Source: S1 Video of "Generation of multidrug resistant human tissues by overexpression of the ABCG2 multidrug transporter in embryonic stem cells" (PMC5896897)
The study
The authors use the Sleeping Beauty transposon system to put GFP-tagged variants of the human multidrug transporter ABCG2, under the constitutive CAG promoter, into HUES9 human embryonic stem cells. They then test the properties of the stem cells, their differentiation and their response to toxic drugs.

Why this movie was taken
It is part of the description of cardiomyocytes derived from the transgenic line; a companion movie (S2 Video) shows cardiomyocytes from the parental HUES9 line. The cells here carry GFP-ABCG2-R482G, a variant with altered substrate recognition. They were obtained by spontaneous differentiation through embryoid bodies; colonies were isolated mechanically and re-plated on gelatin. Single panel: green is taken to be GFP-ABCG2-R482G, overlaid on a grey image that appears to be transmitted light (the paper does not describe the channels of this movie). No drug treatment is mentioned for it. Frame interval, duration, exact age of the culture and scale are not stated.

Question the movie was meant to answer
What contractile activity, if any, is seen in cardiomyocytes derived from stem cells carrying this transgene?

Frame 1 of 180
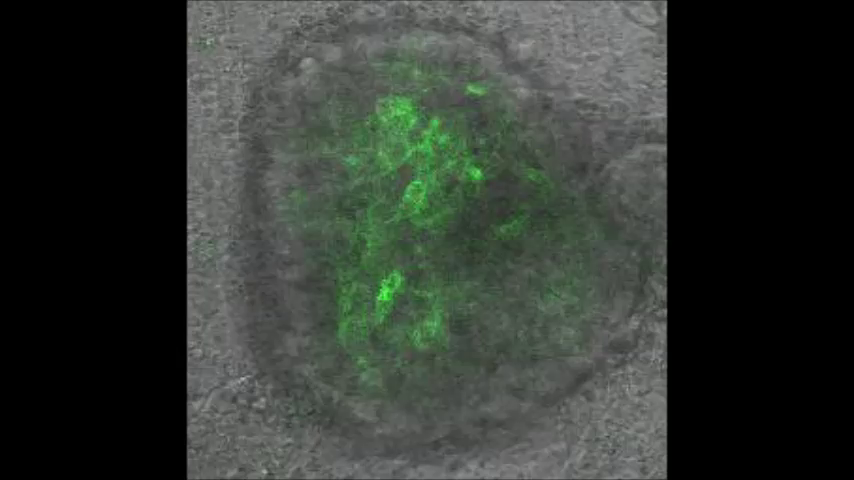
The system is a mound of human cells grown from an embryoid body and re-plated on gelatin, thick enough to darken the transmitted light against the thinner surroundings. Such outgrowths usually mix cardiomyocytes with other cell types. In stem-cell-derived cardiomyocytes generally, spontaneous depolarisation opens calcium channels, calcium entry triggers further release from the sarcoplasmic reticulum, and the calcium lets myosin pull on actin. Gap junctions pass the excitation on, so coupled cells shorten together and drag passive neighbours along.

These cells also carry GFP-ABCG2-R482G, an ATP-driven efflux pump with altered substrate recognition. GFP reports where the transporter is, not calcium or voltage, so contraction has to be read from tissue displacement. The movie asks whether cells that differentiated with this transgene can still beat.

The mound's interior still expresses the transporter, so the CAG promoter remains active after differentiation in at least some cells. Expression is patchy: a few cells are intense, and one is brighter around its outline, as expected for a plasma-membrane protein, though resolution is limited. The dimmer regions may reflect weaker expression, partial silencing, or cells out of focus in thick tissue. A single frame cannot show whether the tissue is contracted or relaxed, nor which cells are cardiomyocytes; the bright cells serve as landmarks for any movement.

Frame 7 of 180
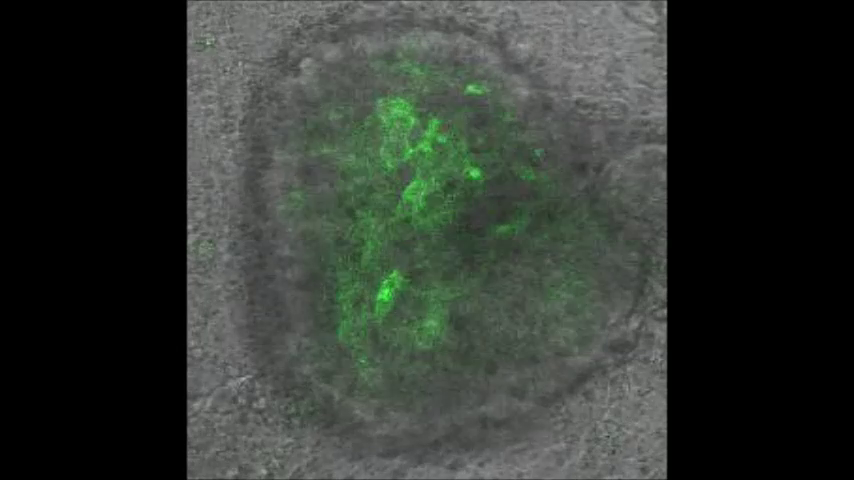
The mound rests in this interval, with no contraction. The cells expressing the transporter keep their spacing, and the tissue edge holds its place. A very small residual displacement fades over the first five frames, which could be the tail of a relaxation that began before the movie. After that the tissue is probably in the pause between spontaneous depolarisations, with calcium low and few cross-bridges pulling. With no beat yet seen and an unknown frame interval, this pause says nothing about beating rate.

The GFP-ABCG2-R482G pattern stays with the same cells, as expected for a stably integrated transgene. The small changes in each cell's outline differ randomly from one image to the next, so they are recording noise and not movement of the transporter. The central cell's brighter rim around a dimmer middle remains modest support for membrane localisation, although single frames resolve it poorly.

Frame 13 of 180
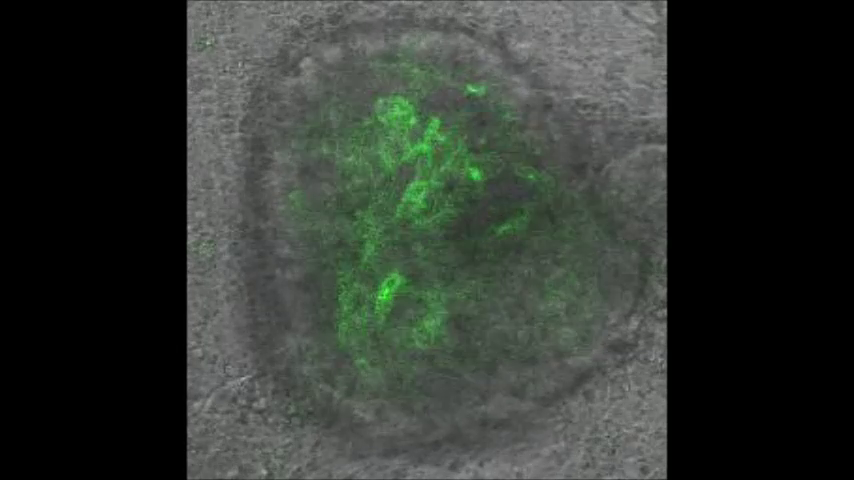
The mound stays at rest. The transporter-expressing cells keep their spacing and the tissue margin stays put, with no coordinated pull and recoil, so the cardiomyocytes are probably still in the relaxed pause between depolarisations. One frame in three repeats its neighbour, so the quiet time contains fewer independent moments than the frame count suggests.

The elongated cell beside the dark, weakly expressing region looks more distinct at frame 13, but its brightness rises and falls from image to image without movement, so this is flicker and not new synthesis of GFP-ABCG2-R482G. The brightest cell lower in the mound shows a dimmer spot within a brighter rim at its upper end. This may be a nucleus, from which a membrane transporter would be excluded, and it gives modest support for localisation to membranes.

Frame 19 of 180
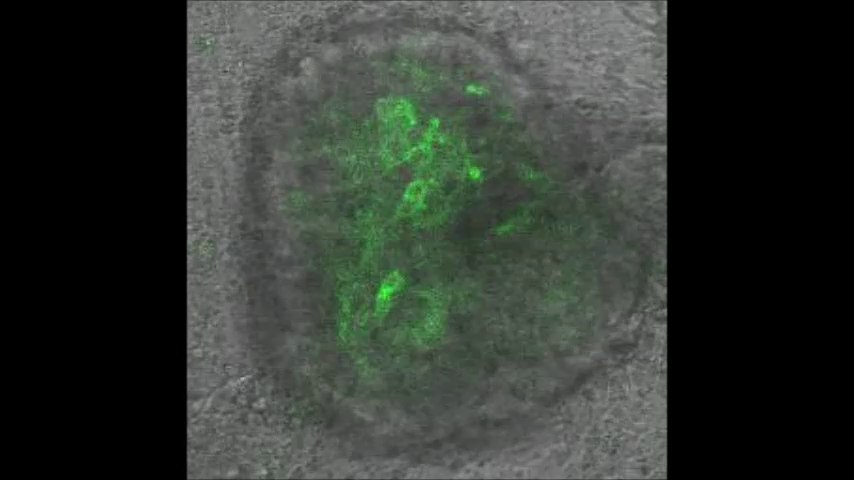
The mound remains at rest. The transporter-expressing cells keep their spacing and the margin stays in place, so no shortening strong enough to drag neighbours occurs. The transmitted-light texture of the mound is equally still, which argues against a contraction along the viewing axis, since that should alter the focus of tissue over a wide area. The quiet interval between depolarisations therefore continues.

GFP-ABCG2-R482G appears to redistribute inside cells, with the central cell's rim looking clearer while the lower bright cell's dim centre and the elongated cell beside the dark region look weaker. These opposite changes in cells that stay put are image noise and not transporter trafficking. They do not count against a nucleus in the lower cell; membrane localisation remains plausible but is not proven at this resolution.

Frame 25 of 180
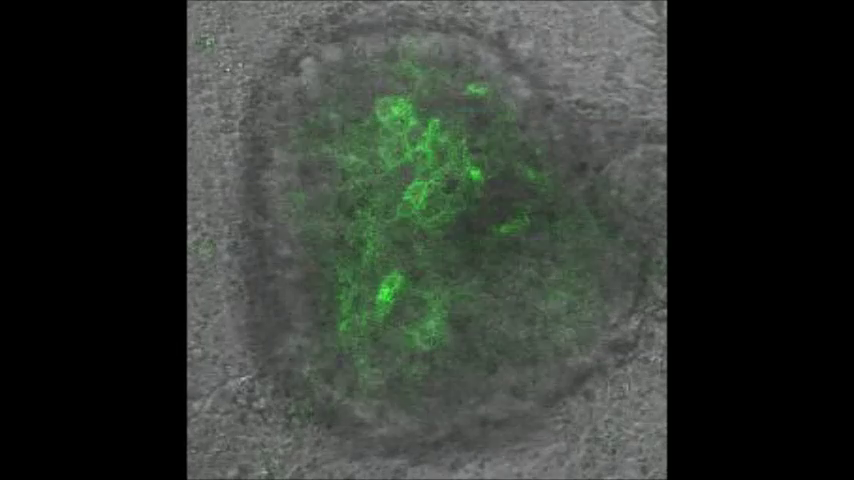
The mound contracts for the first time in the movie. After resting until frame 21, tissue inside it is displaced by frame 22, is furthest out near frame 24, and has largely sprung back by frame 25. A rise within one or two frames followed by a quick recoil fits coupled cardiomyocytes firing together, with calcium released, cross-bridges pulling, and calcium cleared again, although calcium and voltage are not recorded.

The pull is real but small, about a twentieth of a bright cell's length. It draws tissue on the two flanks of the bright core apart, one flank moving away from the dark region and the tissue of the dark region moving the opposite way, while the lower part of the mound shifts toward its own margin. The different directions rule out a shift of the whole dish, and the surrounding cells stay still. Transmitted light shows the same movement as GFP, so it is movement of tissue and not a change in GFP-ABCG2-R482G.

The flicker of the elongated cell beside the dark region does not follow this beat and carries no contraction signal.

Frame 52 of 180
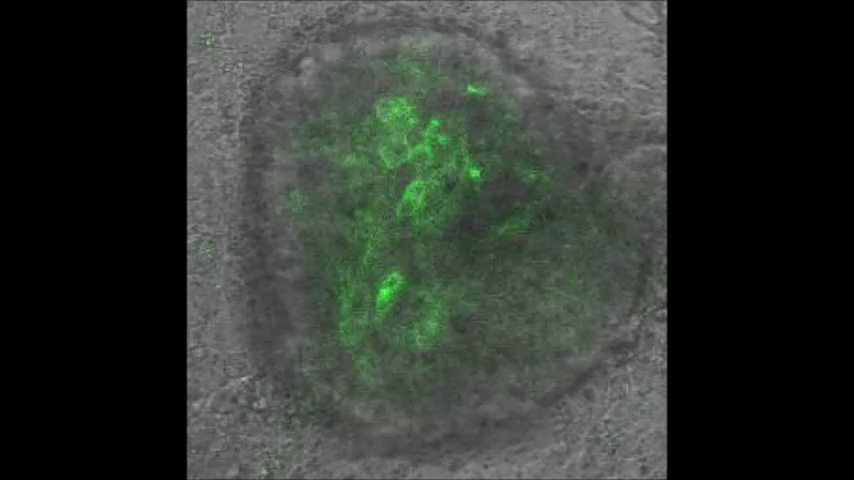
The mound relaxes, rests and then beats again. Recoil from the first contraction finishes by about frame 30, the tissue stays still until about frame 46, and a second contraction begins by frame 48, peaks near 49 and has almost recoiled by 52. The beats are about 26 frames apart. The likely basis is a pacemaker-like depolarisation that recurs once the cells have reset; in stem-cell-derived cardiomyocytes, calcium released from the sarcoplasmic reticulum is known to contribute to this through sodium-calcium exchange (PMC6042741).

The same flanks move in the same directions as before. The core with the strongest GFP-ABCG2-R482G widens by about 2% in area while the bands that flank it narrow by about 2 to 5%. The brightest cells therefore look stretched, not shortened. The force may come from cells in the flanking bands or beneath the core; alternatively, the core may be squeezed outward by contraction at another depth and press the bands against a fixed margin.

The mound shows no lasting shortening, spreading or detachment, as expected when elastic tissue recoils after each twitch.

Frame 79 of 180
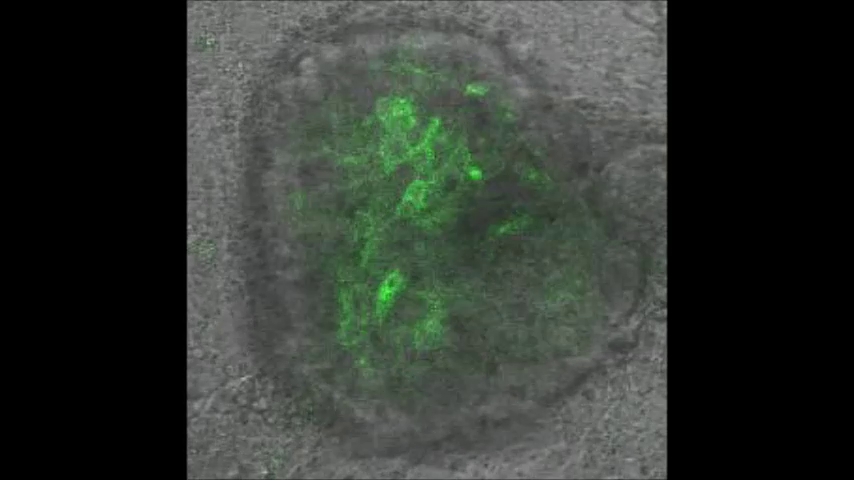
The mound beats a third time. It rests through most of the interval, contracts near frames 75 to 76 and is back at its resting position by about 79, again about 26 frames after the previous beat. The repeated spacing now supports a spontaneous rhythm in coupled cardiomyocytes more than a chance shift of the tissue.

The flanks of the bright core again separate and the core widens slightly, whereas cells on the gelatin outside the mound do not move. Force is thus generated within the mound and largely taken up inside it, with the outer margin acting as a nearly fixed anchor.

The expressing cells keep their neighbours, and the GFP-ABCG2-R482G signal does not dim noticeably. The elongated cell beside the dark region happens to look sharp at frame 79, but the tissue has already relaxed by then, so this is flicker and not a contraction caught partway. The lower bright cell's dim spot is still compatible with a nucleus.

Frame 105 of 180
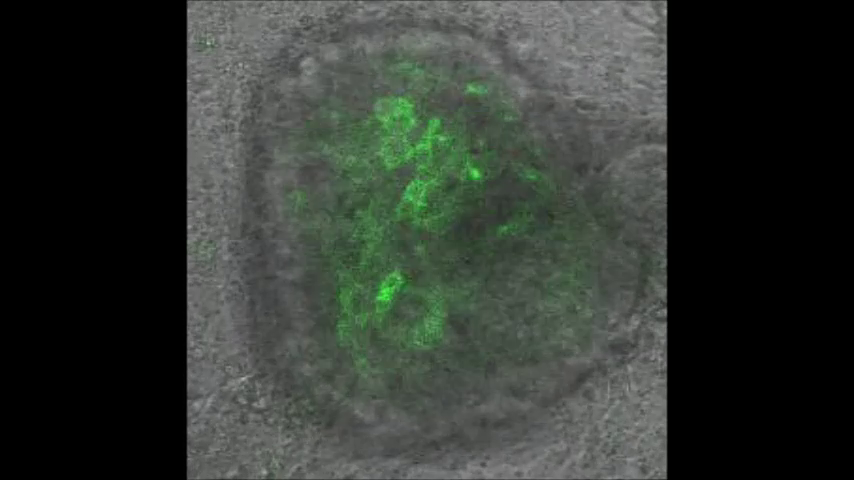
The mound beats a fourth time, displaced around frames 100 to 102 and back at rest by 105, about 25 frames after the third beat. Each contraction with its main recoil takes roughly five frames, so the tissue spends about four-fifths of each cycle relaxed. In stem-cell-derived cardiomyocytes generally, relaxation follows when calcium is pumped back into the sarcoplasmic reticulum and out of the cell, and elastic tissue recoils.

Distant parts of the mound move within about one frame of each other, so the excitation probably spreads through well-coupled tissue faster than this recording resolves. The lower part seems to lead the upper slightly, but an image built up line by line would give the same lag, so no conduction direction can be read.

GFP-ABCG2-R482G persists in the same cells, so the contraction occurs in tissue that still expresses the transporter, though not necessarily in the brightest cells. The shorter, fainter look of the elongated cell and of the lower bright cell's trailing end at 105 is flicker in resting tissue.

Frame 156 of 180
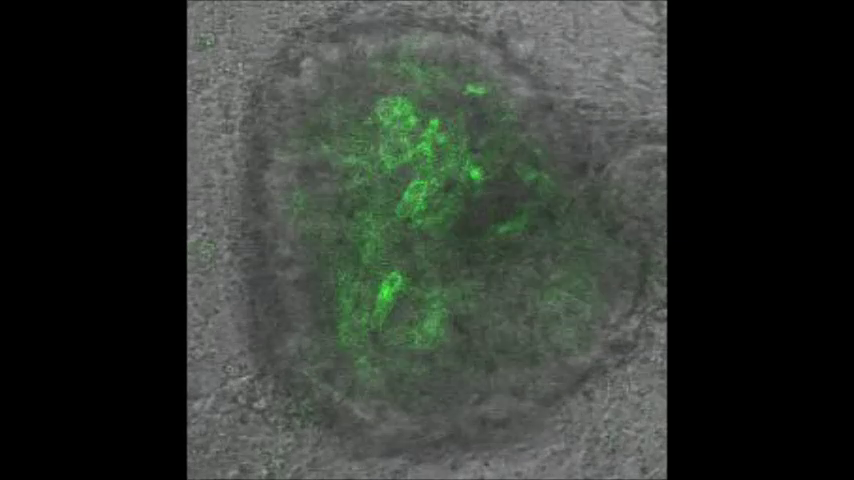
The mound keeps beating regularly, with the fifth contraction near frame 126 and the sixth near 151. The gaps are again about 25 frames, and the tissue rests in between with no extra or skipped beats. So steady a rhythm suggests that one dominant pacemaker site, or a well-coupled group of cells, drives the cardiomyocytes; the site itself is not visible.

The strength is steady too. The flanks of the bright core move apart by about the same distance as in earlier beats, the core widens by about 2%, and everything returns to its former place. There is no sign of fatigue, lasting shortening or detachment. The rate in beats per minute cannot be given because the real frame interval is unknown.

GFP-ABCG2-R482G stays in the same cells. The elongated cell and the lower bright cell's trailing end vary out of step with each other and with the beat, so those changes do not report uneven pull. The central cell's rim and the lower cell's dim spot modestly favour membrane signal around an excluded interior.

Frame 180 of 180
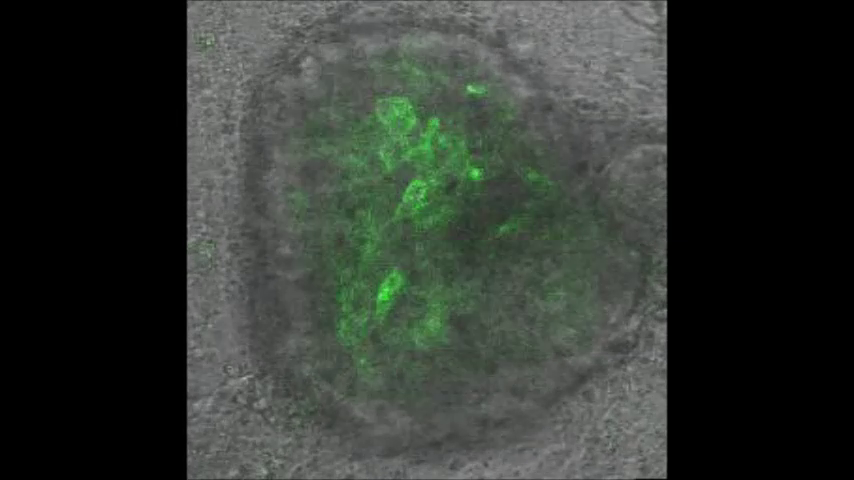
The mound is still beating as the movie ends. It rests until about frame 174, contracts for the seventh time with a peak near 177, and has nearly recoiled at 180. This beat comes about 26 frames after the sixth, so the rhythm has neither slowed nor sped up noticeably. The flanks of the bright core separate in the same directions as before, and the expressing cells return to the same neighbours and spacing. Working cardiomyocytes within or beneath this plane are the best explanation: slow crawling, drift or a passive tilt would not give a brief, regular twitch that points different ways in different parts of the tissue.

GFP-ABCG2-R482G stays in the same cells to the end, so tissue that carries and still expresses the transgene can contract rhythmically. The central cell's brighter rim and the lower cell's dim spot remain modest support for membrane signal around an excluded interior, probably the nucleus. Which of the expressing cells are cardiomyocytes is not shown; the brightest ones may be carried passively by contracting neighbours.

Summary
The system is an attached mound of cells grown from an embryoid body, still expressing GFP-ABCG2-R482G in its interior. It beats. Cardiomyocytes in such outgrowths generally depolarise spontaneously, release calcium, shorten through actin and myosin, and drag coupled neighbours with them. GFP here reports the transporter, so contraction is read from tissue displacement.

The mound contracts seven times, near frames 24, 50, 76, 101, 126, 151 and 177. The gaps are 25 to 26 frames. Each beat rises within one or two frames and mostly recoils within about four, so the tissue is relaxed for about four-fifths of each cycle. The displacement is small, at most about a twentieth of a bright cell's length, and its size is steady. The two flanks of the bright core move apart, the lower part shifts toward its margin, and cells outside the mound stay still. The core widens by about 2% in area while the bands flanking it narrow by 2 to 5%. The expressing cells return to the same places after every beat, and the mound neither spreads nor detaches.

The kymograph line looks level because it crosses the core, where tissue moves little as the flanks pull apart. The fading and sharpening of single cells, including the difference between frames 79 and 105, is flicker unrelated to the beat. One frame in three repeats its neighbour. Real times are unknown.

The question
The movie answers it: tissue derived from stem cells carrying this transgene shows spontaneous, regular, weak contractions with full recoil. Regularity, brevity and opposite directions of movement in different regions argue against drift or focus change. The parental HUES9 movie also shows regular beats, about 22 frames apart, in a cluster that pulls inward by about a tenth of its area. The two rates cannot be compared without frame intervals, and the amplitudes differ with the size and thickness of the tissue and the imaging used. One mound from each line therefore shows that the transgene is compatible with beating, not that it leaves rate or force unchanged. The movie does not identify which expressing cells are cardiomyocytes, or show calcium, voltage or conduction direction.

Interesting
1. The core with the strongest transporter signal is stretched at each beat while weaker flanking bands narrow (all seven beats). The contractile cells may lie mainly in those bands or beneath the core, with the brightest cells passive; or the core may be squeezed outward against a fixed margin. The strain pattern is clear, its cause uncertain. Volumetric imaging of beating with a calcium dye, then troponin staining of the same mound, would separate these.

2. Transporter signal is concentrated in the interior and weak around the periphery and in the dark region (frames 1 to 180). Some cells may silence the transgene, lineages may express it differently, or thickness may hide signal. In human iPSCs, fluorescent-protein transgenes stayed on through cardiac differentiation whereas a dCas9-VPR transgene was silenced (PMC10876724), so silencing depends on the cargo. Optical sections with lineage staining and transgene mRNA from sorted cells would test this.

3. The central cell and the lower bright cell show a brighter rim around a dim interior, clearest when resting frames are considered together. This could be membrane transporter around an excluded nucleus. Confidence is moderate because resolution is low. Nuclear and membrane dyes with confocal imaging would test it.

